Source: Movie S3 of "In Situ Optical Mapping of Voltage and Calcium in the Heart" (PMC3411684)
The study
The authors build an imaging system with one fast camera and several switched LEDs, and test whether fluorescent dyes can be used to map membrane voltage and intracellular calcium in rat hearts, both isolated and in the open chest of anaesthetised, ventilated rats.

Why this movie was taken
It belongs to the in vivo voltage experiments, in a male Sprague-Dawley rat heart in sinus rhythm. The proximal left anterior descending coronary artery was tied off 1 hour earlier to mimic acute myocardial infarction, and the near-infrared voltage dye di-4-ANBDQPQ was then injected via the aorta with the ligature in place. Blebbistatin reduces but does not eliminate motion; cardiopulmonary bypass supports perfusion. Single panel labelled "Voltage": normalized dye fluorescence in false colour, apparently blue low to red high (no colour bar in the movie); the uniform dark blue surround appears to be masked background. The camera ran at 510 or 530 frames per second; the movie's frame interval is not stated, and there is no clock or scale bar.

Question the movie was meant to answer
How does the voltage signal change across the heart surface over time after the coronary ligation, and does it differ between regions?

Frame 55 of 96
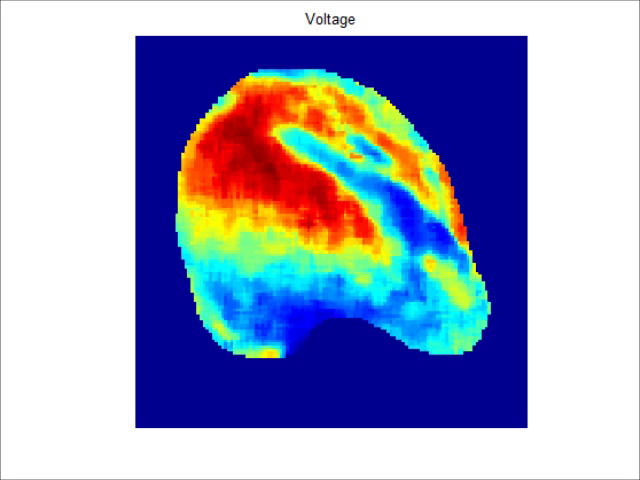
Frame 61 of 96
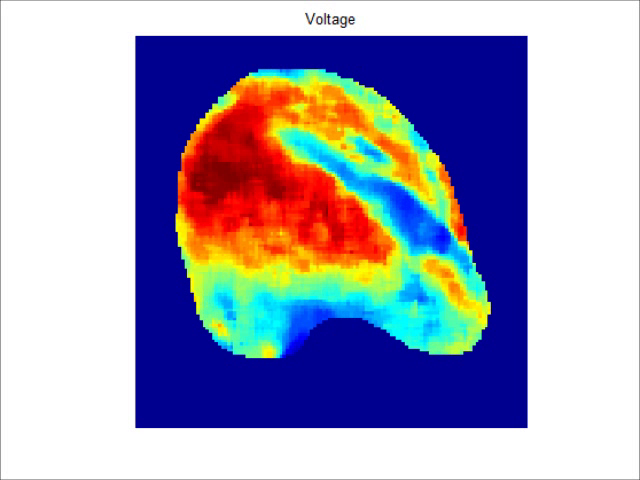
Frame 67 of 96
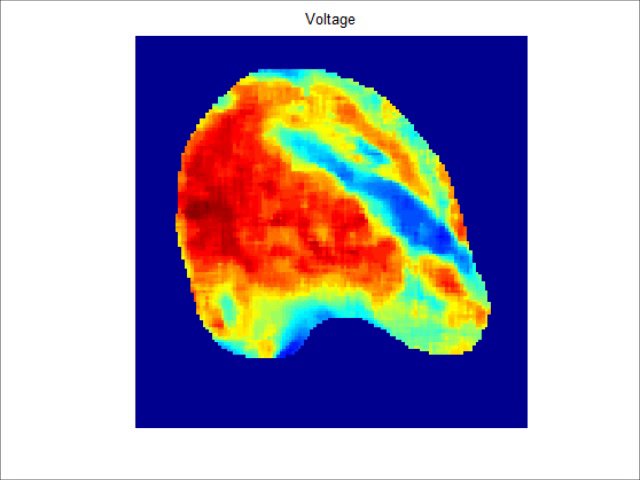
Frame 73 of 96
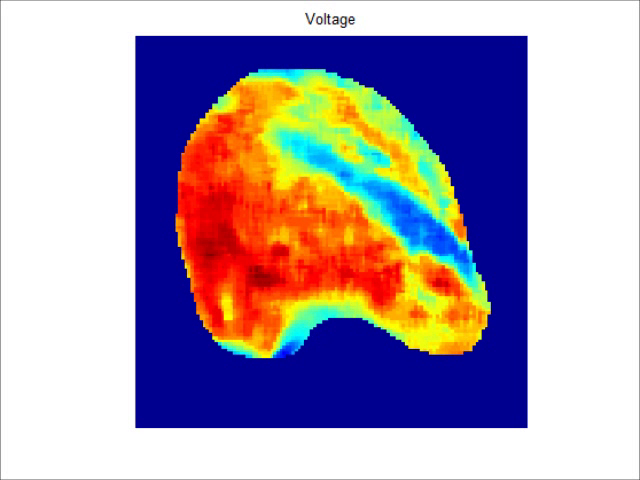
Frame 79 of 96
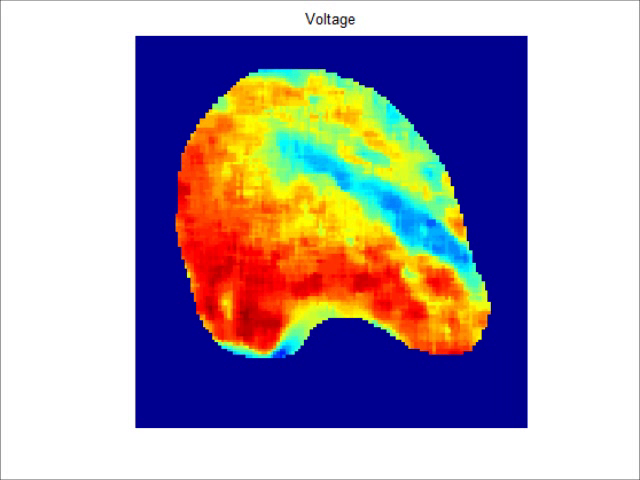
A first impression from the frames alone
Recovery follows a gradient across the wave, so muscle excited at similar times recovers very differently. Seen: by frames 55-61 the wave is a nearly straight front, with band-side muscle and the opposite margin both high behind it (the margin perhaps one map later). By 79-91 the band side has fallen to low-intermediate while the opposite margin is still high, so the low zone opens beside the band and widens away from it. Knowledge: with uniform action potentials, recovery would repeat activation order. Inference: action potential duration may lengthen with distance from the band, as expected if the band side is ischaemic (KATP opening, raised potassium) or if there is a normal regional transient-outward gradient. Such a dispersion would favour re-entry. Motion that keeps the margin high could produce the same picture.

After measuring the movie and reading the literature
Voltage signal fades sooner beside the infarct
In one beat of one infarcted rat heart, the voltage-dye signal falls sooner beside the dark infarct band than at the far edge even where both were excited together, but the short movie, leftover heart motion and lack of a before-ligation recording mean the cause cannot be told.

The deciding tests cannot be run: there is no pre-ligation recording, no ratiometric or raw trace, and the movie stops before recovery completes. What follows concerns one beat in one heart.

The reader noticed that muscle beside the blue band loses its voltage signal early while the opposite margin, excited at nearly the same time, stays high. That is present. The movie contains 16 different maps, each shown six times, about 30 ms judging by Fig. 4B. Among 11,049 pixels excited within the same 1.5-map window, the signal left six maps later rises from 0.43 of peak beside the band to 0.91 at the far margin, and the trend survives resampling of 28 blocks. Away from the outline it is smaller, 0.43 to 0.63, and it has vanished there at seven maps. Recovery still follows activation closely (rho 0.82), so "very differently" overstates it.

I first suspected baseline drift, because the pre-wave baseline falls beside the band. Subtracting that trend through the whole beat cuts the correlation to 0.31, and to 0.10 in the interior. But pixels activated late show the drift flattening by map 5, so this over-corrects, and pixels with almost no drift still show the gradient (0.45 to 0.92; 13 blocks, CI 0.11-0.96). Their interior alone is too few blocks to decide. Drift is therefore not the main answer.

Motion remains the leading single suspect, about 45%. The dye-poor band core rises and the right rim falls in the same window. An uninfarcted heart in vivo has an edge that stays high and a rim that falls and rises again, whereas the motion-free isolated heart recovers uniformly. The authors report residual motion, and a review says motion distorts repolarization while sparing the upstroke. Against it, the falls are locked to local activation. Motion in the viable wall itself was not measured.

A true electrical difference is about as likely: normal rat ventricles show 8-11 ms of dispersion, and shortening in ischaemic muscle is known in rabbit, though another rabbit study found no zone difference. Lengthening of action potentials with distance from the band is not shown, because no complete action potential is recorded.

The paper plots these maps in Fig. 4B without analysing recovery; all five figures were viewed. I judge the observation confirmed and its cause undecided.

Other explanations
1. Normal dispersion of recovery (transient-outward current, electrotonic effects), about 25%. For: normal rat epicardium has APD dispersion 11.0 ms and repolarization dispersion 8.2 ms (PMC3792354), more than the ~5 ms spread in a different measure here. Against: there the longest APD is at the earliest site; here the early band-tip falls fast.
2. Shortening beside the ischaemic territory (KATP opening, raised potassium), about 20%. For: right direction; survives partial correlation and drift-free selection; known in rabbit ischaemic zone (PMC5581400). Against: the flank is dye-loaded, so perfused; interior gradient gone at seven maps; no pre-ligation control.
3. Activation order, drift or previous-beat tail alone, about 10%. For: rho 0.82 with activation; full detrending weakens the gradient to 0.31, interior 0.10. Against: persists in activation-matched, drift-free pixels.

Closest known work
Nearest: PMC3792354 (passages opened): optical maps of isolated normal rat ventricles, APD tied to activation, APD dispersion 11.0 ms, repolarization dispersion 8.2 ms. Same: rat epicardium, regional recovery. Differs: no infarct, complete action potentials.
PMC5581400 (passages opened): rabbit regional ischaemia, APD80 shortens in the ischaemic zone at 10-15 min. Differs: ex vivo, paced, motion blocked, pre-ischaemic control.
PMC3092506 (passages opened): rat LAD ligation, border-zone MAP duration dispersion rises, in step with early fibrillation. Same species and ligation. Differs: point electrodes.
PMC10952556 (passages opened): motion distorts baseline and repolarization but largely spares the upstroke. Same pattern as suspected here. Differs: review, rabbit example.
PMC4350948 (passages opened): rabbit ischaemia-reperfusion, no APD80 difference between zones; speaks against a general rule.
Left as new: only an in vivo, single-beat picture of an early recovery gradient beside an acute rat infarct, cause unproven.

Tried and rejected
My own first verdict, that baseline drift explains most of the gradient, is withdrawn: whole-beat detrending over-corrects (slope-fraction rho flips from 0.36 to -0.39) and drift-free pixels keep the gradient. First distance-from-band analysis rejected: mask included background; redone in a check. Activation order as full cause: rejected by matched bins. Outline effect as sole cause: rejected at six maps by the interior pixels (18 blocks, CI 0.29-0.86), though it contributes. Saturation: under 1% of panel pixels in frames checked. Baseline choice: no change (rho 0.68). Amplitude scaling alone: rejected, absolute fall also varies (75 to 16 units). APD50/80 in S3: impossible, movie ends too soon.

